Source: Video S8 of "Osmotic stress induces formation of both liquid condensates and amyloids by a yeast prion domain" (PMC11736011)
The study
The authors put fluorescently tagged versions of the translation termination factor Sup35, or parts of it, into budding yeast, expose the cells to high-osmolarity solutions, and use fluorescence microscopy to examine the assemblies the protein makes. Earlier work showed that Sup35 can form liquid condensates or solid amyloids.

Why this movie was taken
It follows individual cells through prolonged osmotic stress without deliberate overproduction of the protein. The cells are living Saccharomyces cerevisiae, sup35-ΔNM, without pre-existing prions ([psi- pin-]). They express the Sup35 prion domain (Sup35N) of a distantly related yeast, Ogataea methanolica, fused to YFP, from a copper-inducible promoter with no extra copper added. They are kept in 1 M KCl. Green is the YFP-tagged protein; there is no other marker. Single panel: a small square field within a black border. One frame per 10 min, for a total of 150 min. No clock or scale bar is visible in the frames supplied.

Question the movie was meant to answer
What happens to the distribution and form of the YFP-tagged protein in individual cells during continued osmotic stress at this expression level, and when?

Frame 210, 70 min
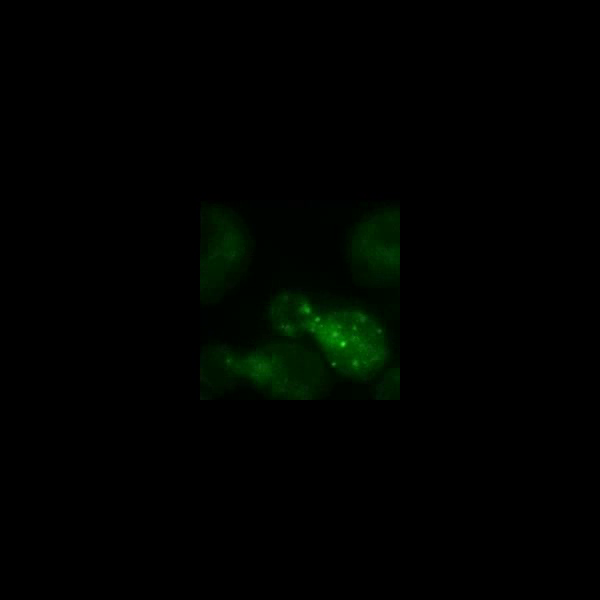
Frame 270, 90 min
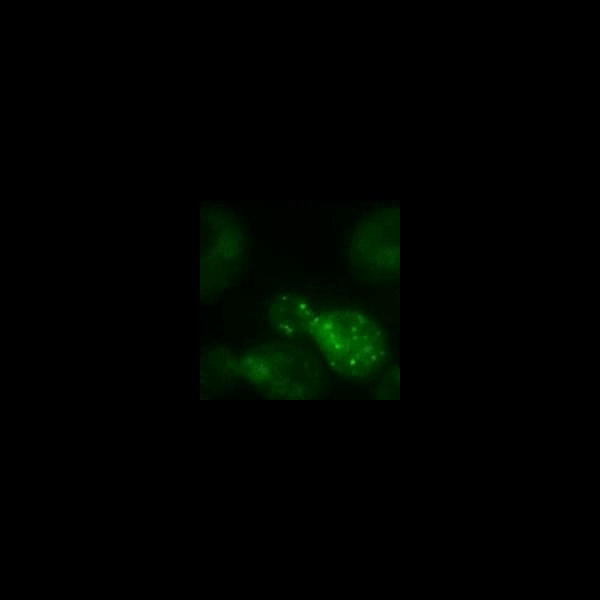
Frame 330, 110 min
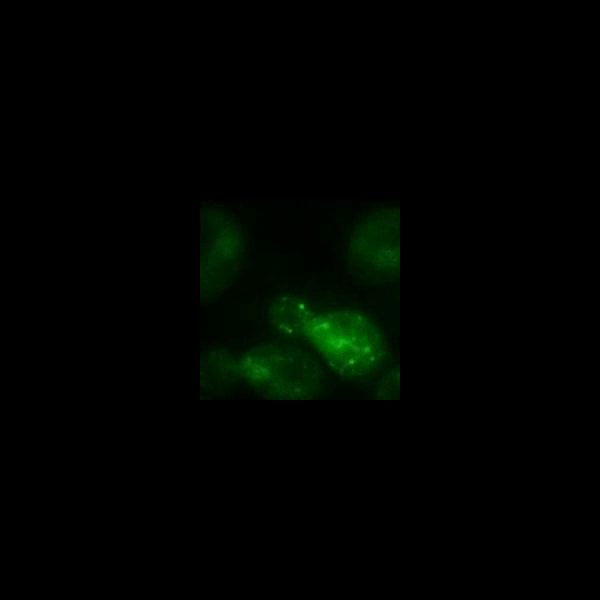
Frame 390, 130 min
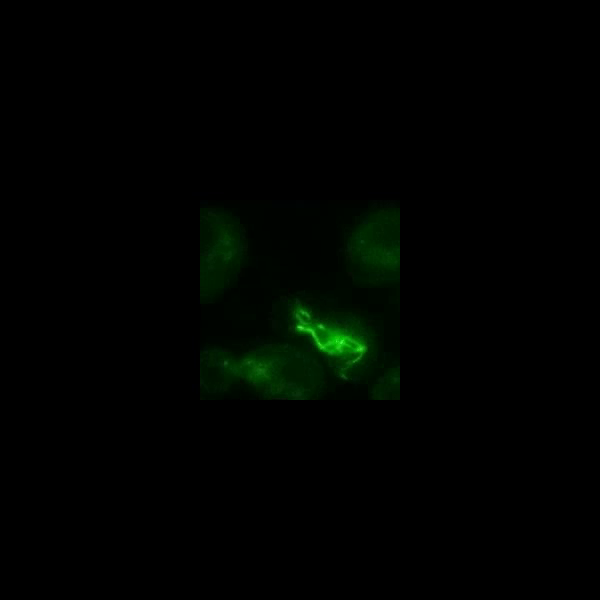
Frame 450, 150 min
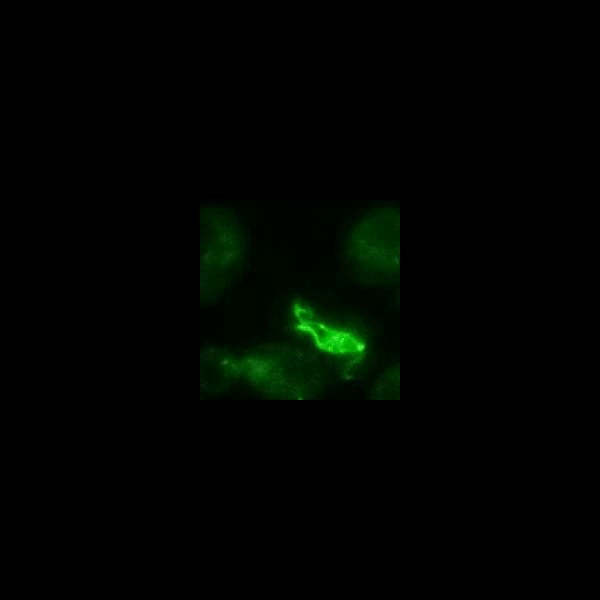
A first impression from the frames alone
Foci that lasted over an hour vanish as fibres take the soluble pool, so most may be reversible condensates and not small amyloids. Seen: many separate foci persist to about 100 min, several are still present at 110, and almost all away from the strands are gone by 120-130 as the network appears and the diffuse signal collapses. The same loss occurs in the bud, whose half away from the neck shows no strand. Inference: liquid or gel foci in exchange with soluble protein should dissolve once fibres pull it below their saturation level, whereas finished amyloid particles should survive. The earlier lack of fusion and rounding then need not mean solidity. Capture of foci by strands, or movement out of focus, could also remove them.

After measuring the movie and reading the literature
Droplets fade far from growing prion fibres
In one stressed yeast mother-and-bud pair, as amyloid fibres grew, most bright protein spots lying away from the fibres faded while the spread-out protein in the bud drained away, which fits fibres starving the droplets but does not prove it.

What cannot be tested comes first: images 10 min apart in a single plane do not show whether soluble protein fell before the spots did, and there is one converting pair. Cause is therefore inferred.

The first reader's observation holds. The movie is 15 still images, each held for about 30 frames. After alignment, 11 spots at 110 min lay in the pair more than 8 pixels from a strand. Nine lost at least half their contrast by 120 min; by 130 min seven were within background, three just above and one was not. Copies of 110 min spots pasted into later images were easily detected. Spots on the strand path mostly persisted or merged into strands.

The bud is the cleanest place to look. In its half away from the neck, diffuse signal relative to neighbours was 0.73-0.87 from 10 to 110 min, then 0.55, 0.26 and 0.19, and all four distant bud spots went. Neighbours kept their brightness; one was slightly sharper at 120 min, so a small focus change is possible but does not explain the diffuse loss. Spots held about 5% of the pair's signal, while the strand region's share rose from 40% to 59%, so fibres were built mainly from other protein.

The best reading is that many distant spots were reversible droplets starved by fibre growth. The authors' chemistry on overproducing cells supports reversibility: puncta are mostly hexanediol sensitive, ThT negative and quickly lost on stress removal.

Several measurements go against it. Ten of the 11 spots dimmed slightly from 100 to 110 min, before the bud's diffuse signal moved. Four lay close enough (8-10 pixels) to be captured, and a looser strand definition puts two nearer. The full pattern was found in 0 of 3 other movies. In Video S6 one fibre-bearing pair partly agrees and another keeps some spots; in Video S9 one cell lost its spots without fibres, while a small cell beside a converting one drained. Video S7 could not be tested.

Fig. 9C appears to show this pair, and the paper describes direct conversion. In what I read it does not measure distant spots or the soluble pool. The mechanism is known in vitro: hnRNPA1 fibrils grow from soluble monomer or dissolving droplets, and condensates are considered metastable relative to fibrils. What remains new is one suggestive living example, in which conversion of the cell need not mean conversion of every droplet. Rapid z-stacks through conversion and FRAP of the spots would decide.

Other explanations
1. Capture of whole foci by strands (about 20% for distant foci; likely for near ones). For: near spots merge with strands; the 90th percentile of nearest-neighbour displacement was up to 7.6 px per interval before conversion and 14 px during 110-120 min, so foci at 8.1-10.3 px (4 of 11) are within reach. Against: the other 7 were 13.9-21.1 px away, median movement before was 1.2-2.2 px, and several left a fading residue in place. A rapid pull within 10 min is not excluded.
2. Spontaneous dissolution unrelated to fibres (about 12%). For: one S9 cell did this; slight dimming from 100 to 110 min here. Against: sharp loss coincides with strands.
3. Focus shift or cell rotation (about 8%). For: right-neighbour edge sharpness rose (0.055 to 0.064) at 120 min, a small focus change. Against: left neighbour 0.092 to 0.097, neighbours keep spot detections (though that count includes noise), and the bud's diffuse signal collapses.
4. Each focus converts in place, as the paper's wording could imply (about 5% for distant foci). Against: no strand at most of those positions; little mass in foci.
5. Display scaling or bleaching (<3%): neighbours similar or brighter at 140 min.

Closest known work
Nearest opened: PMC10533390, hnRNPA1 domain in vitro: fibrils 'can grow from the condensates by recruiting soluble monomers either from the dilute phase or from dissolution of smaller droplets'. Same mechanism, purified protein. Left as new: one possible example in a living yeast cell for Sup35, measured at single foci.
PMC11736011 (source, opened): same pair and replacement of puncta by filaments, read as direct conversion.
PMC13684751 (opened): condensates metastable relative to fibrils and sinks, citing Das et al. 2025 (PMC12831641, could not be opened).
PMC13452493 (opened): Ostwald's rule of stages, liquid then amyloid.
PMC13566377, PMC11921396: opened passages; Sup35 condensates and aggregates, no fibre-driven dissolution found in them.
PMC8109789: TDP-43 in vitro; nothing relevant in passages.

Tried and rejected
First registration failed, replaced by exhaustive shift search. First crop ran off the image. Counting maxima over the whole mother was uninformative because strands break into maxima. Mother-periphery diffuse signal was dropped as main evidence (blur, mask with off-cell pixels). Focus and scaling tests on neighbours: no full explanation, but a small sharpness change at 120 min was seen. A saturation concentration was not measurable (one event, compressed 8-bit display video, widefield). S6 and S9 counts use fixed ellipses without registration. A first version of this report overstated how many foci were at background by 130 min, the repeat across movies and the population-level claim; these are corrected.

